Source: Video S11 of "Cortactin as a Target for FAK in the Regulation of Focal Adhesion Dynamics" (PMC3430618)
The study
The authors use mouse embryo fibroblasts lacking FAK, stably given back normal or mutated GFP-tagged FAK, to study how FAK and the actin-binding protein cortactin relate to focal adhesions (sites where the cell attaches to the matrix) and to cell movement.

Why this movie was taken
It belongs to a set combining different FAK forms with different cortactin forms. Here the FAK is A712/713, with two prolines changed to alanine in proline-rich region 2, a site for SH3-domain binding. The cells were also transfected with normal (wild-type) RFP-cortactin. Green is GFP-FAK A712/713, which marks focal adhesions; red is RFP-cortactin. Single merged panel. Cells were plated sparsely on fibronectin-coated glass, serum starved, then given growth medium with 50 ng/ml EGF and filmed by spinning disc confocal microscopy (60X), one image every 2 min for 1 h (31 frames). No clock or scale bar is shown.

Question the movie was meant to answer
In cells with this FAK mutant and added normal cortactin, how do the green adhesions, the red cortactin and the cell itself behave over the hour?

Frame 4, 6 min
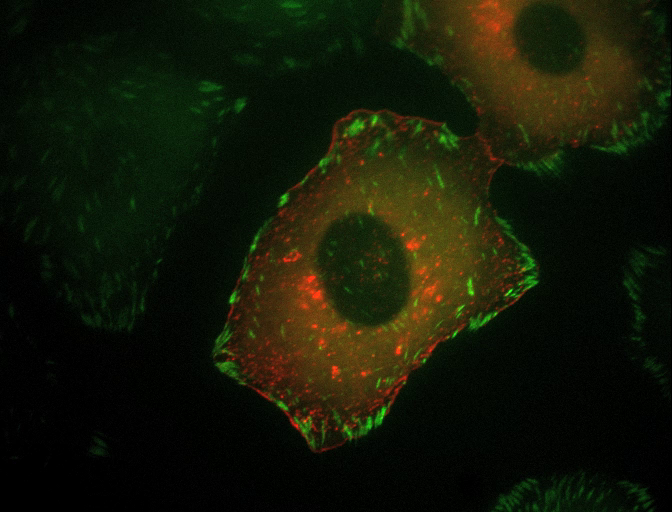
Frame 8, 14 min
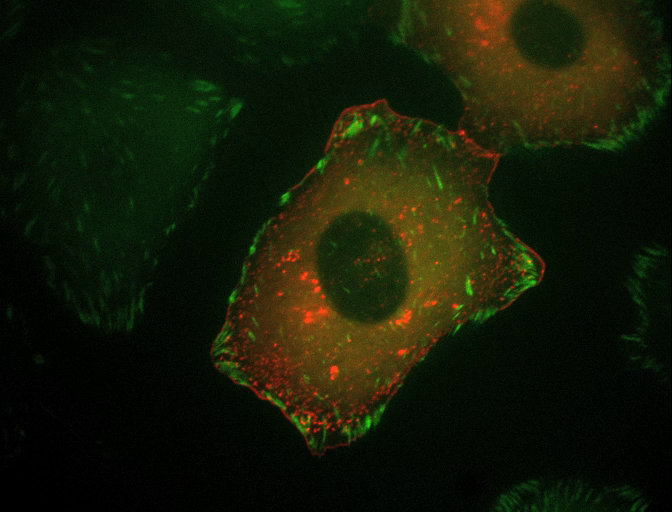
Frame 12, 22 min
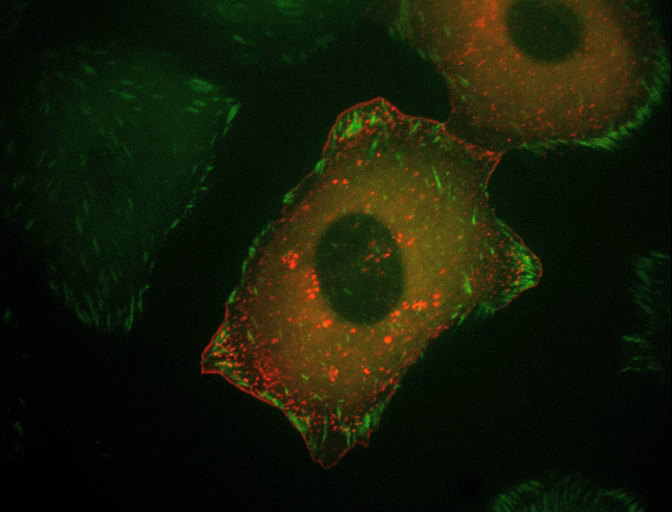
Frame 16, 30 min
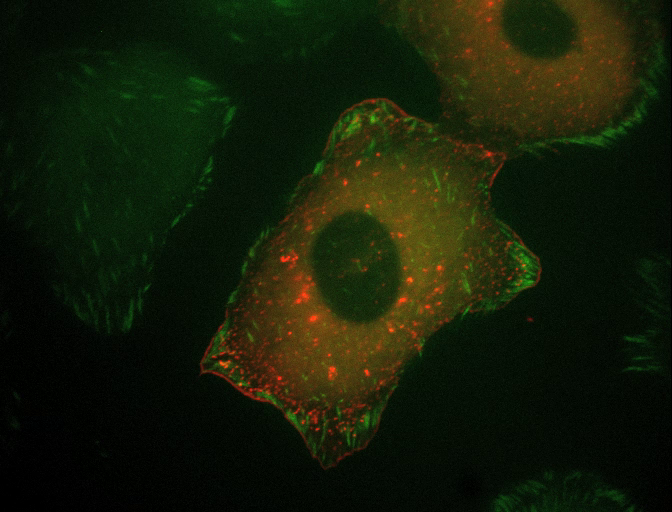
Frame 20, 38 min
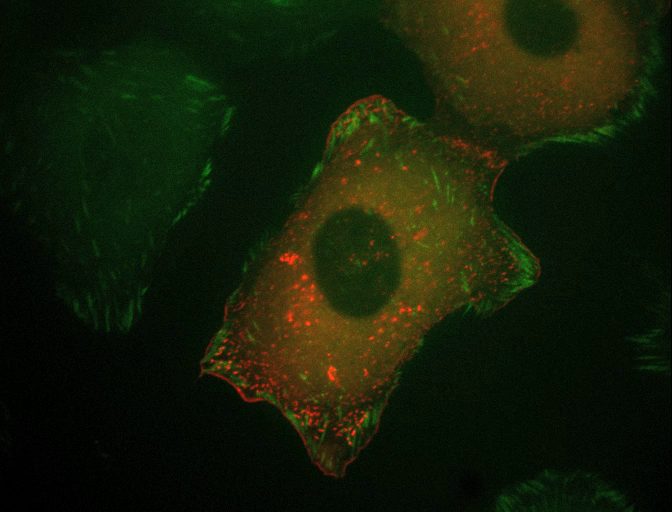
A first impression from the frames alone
Cortactin puncta are kept out of newly covered membrane, then invade it after new FAK streaks form. Seen: from about 12 to 34 min the puncta form an arc level with or just behind the old FAK plaques, and the new membrane beyond them has a cortactin rim but few puncta. Short FAK streaks appear in that lobe from about 34 min. Puncta move into it from about 38 min and fill much of it by 48-60 min, lying between FAK streaks and partly aligned with them. Known: cortactin marks endocytic actin, branched actin and podosome cores, and its SH3 domain can bind FAK proline-rich sites. Inference: the lobe may mature in the order rim, adhesion, puncta, with adhesions or thicker ventral actin permitting puncta to form. The notes describe the parts but not this lag. It would mean the puncta are a later stage of adhesion-zone maturation and do not drive the protrusion. It is one lobe sampled every 2 min.

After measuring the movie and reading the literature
Cortactin dots fill one new lobe late
In one lobe of one fibroblast, small cortactin dots stayed mostly out of the newly covered area for about 20 minutes and then filled it, after faint adhesion streaks had begun to form, but three lobes judged by eye in two other movies showed the opposite order and the cause is untested.

The tests that would decide the cause could not be run: lobe thickness, held focus, disturbed adhesions, or a second cell with this FAK mutant and normal cortactin. The order is therefore seen in one lobe, and its cause is untested.

In Video S11 the cell pushes out a bottom lobe with a thin cortactin rim and few dots inside, while an arc of dots stays level with the old FAK plaques. The tip goes from y=450 to 470 px by 22 min and to 481-488 px after 42 min. The front of the dots stays at 428-446 px through 38 min and is at 445-466 px afterwards. In a fixed distal box, dots rise from 0-3.4 per 1000 px (20-38 min) to 9.5-13.0 (52-60 min), with a dip at 48 min. The gap between tip and dots grows from 18 to about 38 px and falls to 23; it does not fully close.

Faint FAK streaks appear by about 22-32 min, earlier than first reported. FAK comes first in 84-96% of pixels that receive both. But FAK covers more area, and in the distal box its fraction is flat from 26 to 38 min and rises again together with the dots.

Within this cell, 2 of 4 regions show FAK first. The top lobe is ambiguous: one measure gives dots first in 26-64% of pixels, a stricter count gives FAK first. The right corner is too small to judge. In other movies, 3 lobes in S7 and S10 show cortactin clusters first, by eye, all with 3YE cortactin. S12 weakly resembles the finding; S6 and S9 were not judged. Fig 8B row 1 shows clusters early with normal cortactin and normal FAK. So the order is not general over the lobes seen, but no matched control exists.

As dots enter, diffuse red in the lobe rises from 0.13-0.19 to 0.35-0.54 of cytoplasm and green from 0.20 to 0.64. I infer filling of a thin lobe as the leading account (0.45). Against it, a diffuse cloud precedes the dots by some minutes, and fine contrast changes leave focus open. Slowing of the edge fails as a simple cause, since a 10-min stall at 22-32 min brought no dots. The dots probably did not drive the early part of this protrusion, since it grew with few dots inside; their identity is unknown.

Fig 8B appears to show this lobe, but the passages read do not remark on the delay. PMC3245448 already links cortactin clusters to new adhesions. What is left as new is one measured delay in one lobe.

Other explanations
1. Adhesions permit dots (the reader's order rim, adhesion, dots). Probability about 0.25. For: FAK first in 2 of 4 regions of this cell, bottom lobe 84-96% and left corner 80-89% of pixels with both. The top lobe is ambiguous: first passage gives FAK first 29-58% and dots first 26-64% by threshold, with median dot delay 0 min (rim may be counted), but the stricter count, 7 px in from the edge, has FAK fraction 0.08-0.26 from 8 min and its first dot only at 18 min, which fits the reader. Right corner: FAK first 0-40%, same frame 60-100%, only 20 pixels. Against: 3 lobes in S7 and S10 by eye, all 3YE; and the coincident main FAK rise in the bottom lobe. Adhesions were not perturbed, so permission is untested.
2. Membrane age alone. About 0.1. For: conditional median dot delay 14 min (left corner) and 18-20 min (bottom). Against: top-lobe delay 0 min by first passage, roughly 10 min by the strict count, so not fixed.
3. Focus or optical change makes a substantial part of the gap. About 0.15. For: contrast changes in a check. Against: rim, streaks and upstream dots sharp together.
4. Edge slowing. About 0.05; the 22-32 min stall without dots speaks against it.
Dot identity (endocytic, podosome-like, other) cannot be told: the match at 2 min was 0.20 against 0.16 shifted in the lobe, and only 0.18 against 0.07 near the nucleus, too weak a test.

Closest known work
Nearest opened besides the source: PMC3245448 (passages). Cortactin traces the lamellipodial edge, phosphorylated cortactin forms dots at newly formed focal contacts, and cortactin clusters at nascent adhesions; same link of cortactin clusters to new adhesions, but the panels described are fixed COS7 and HT1080 cells and no delay is given in the passages read. Source PMC3430618 (passages and Figs 6, 8, 9): probably pictures this lobe, does not measure the delay. PMC3978067 (passages): cortactin profile in U2-OS lamellipodia; myosin, not cortactin, dots near the lamellipod-lamellum boundary. Abstract only, not opened: PMC2535565 (nascent adhesions trigger the change from fast to slow actin flow) and PMC2639383 (Arp2/3 dots not dependent on local adhesion). Left as new: only the measured delay in one lobe. Searches covered titles and abstracts, so absence in print is not shown.

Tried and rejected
Stage drift and repeated frames as the cause. Detection threshold as the cause: nine pairs keep the bottom-lobe order. Edge slowing as main cause: the 22-32 min stall had no dot entry. Bleaching as the explanation of falling green contrast: mean green did not fall. Top lobe as a clear counterexample: the strict count points the other way. Persistence test for dot identity: too weak. One nucleus drift reading (8.4, 18.2 px) was ignored as a likely registration failure.

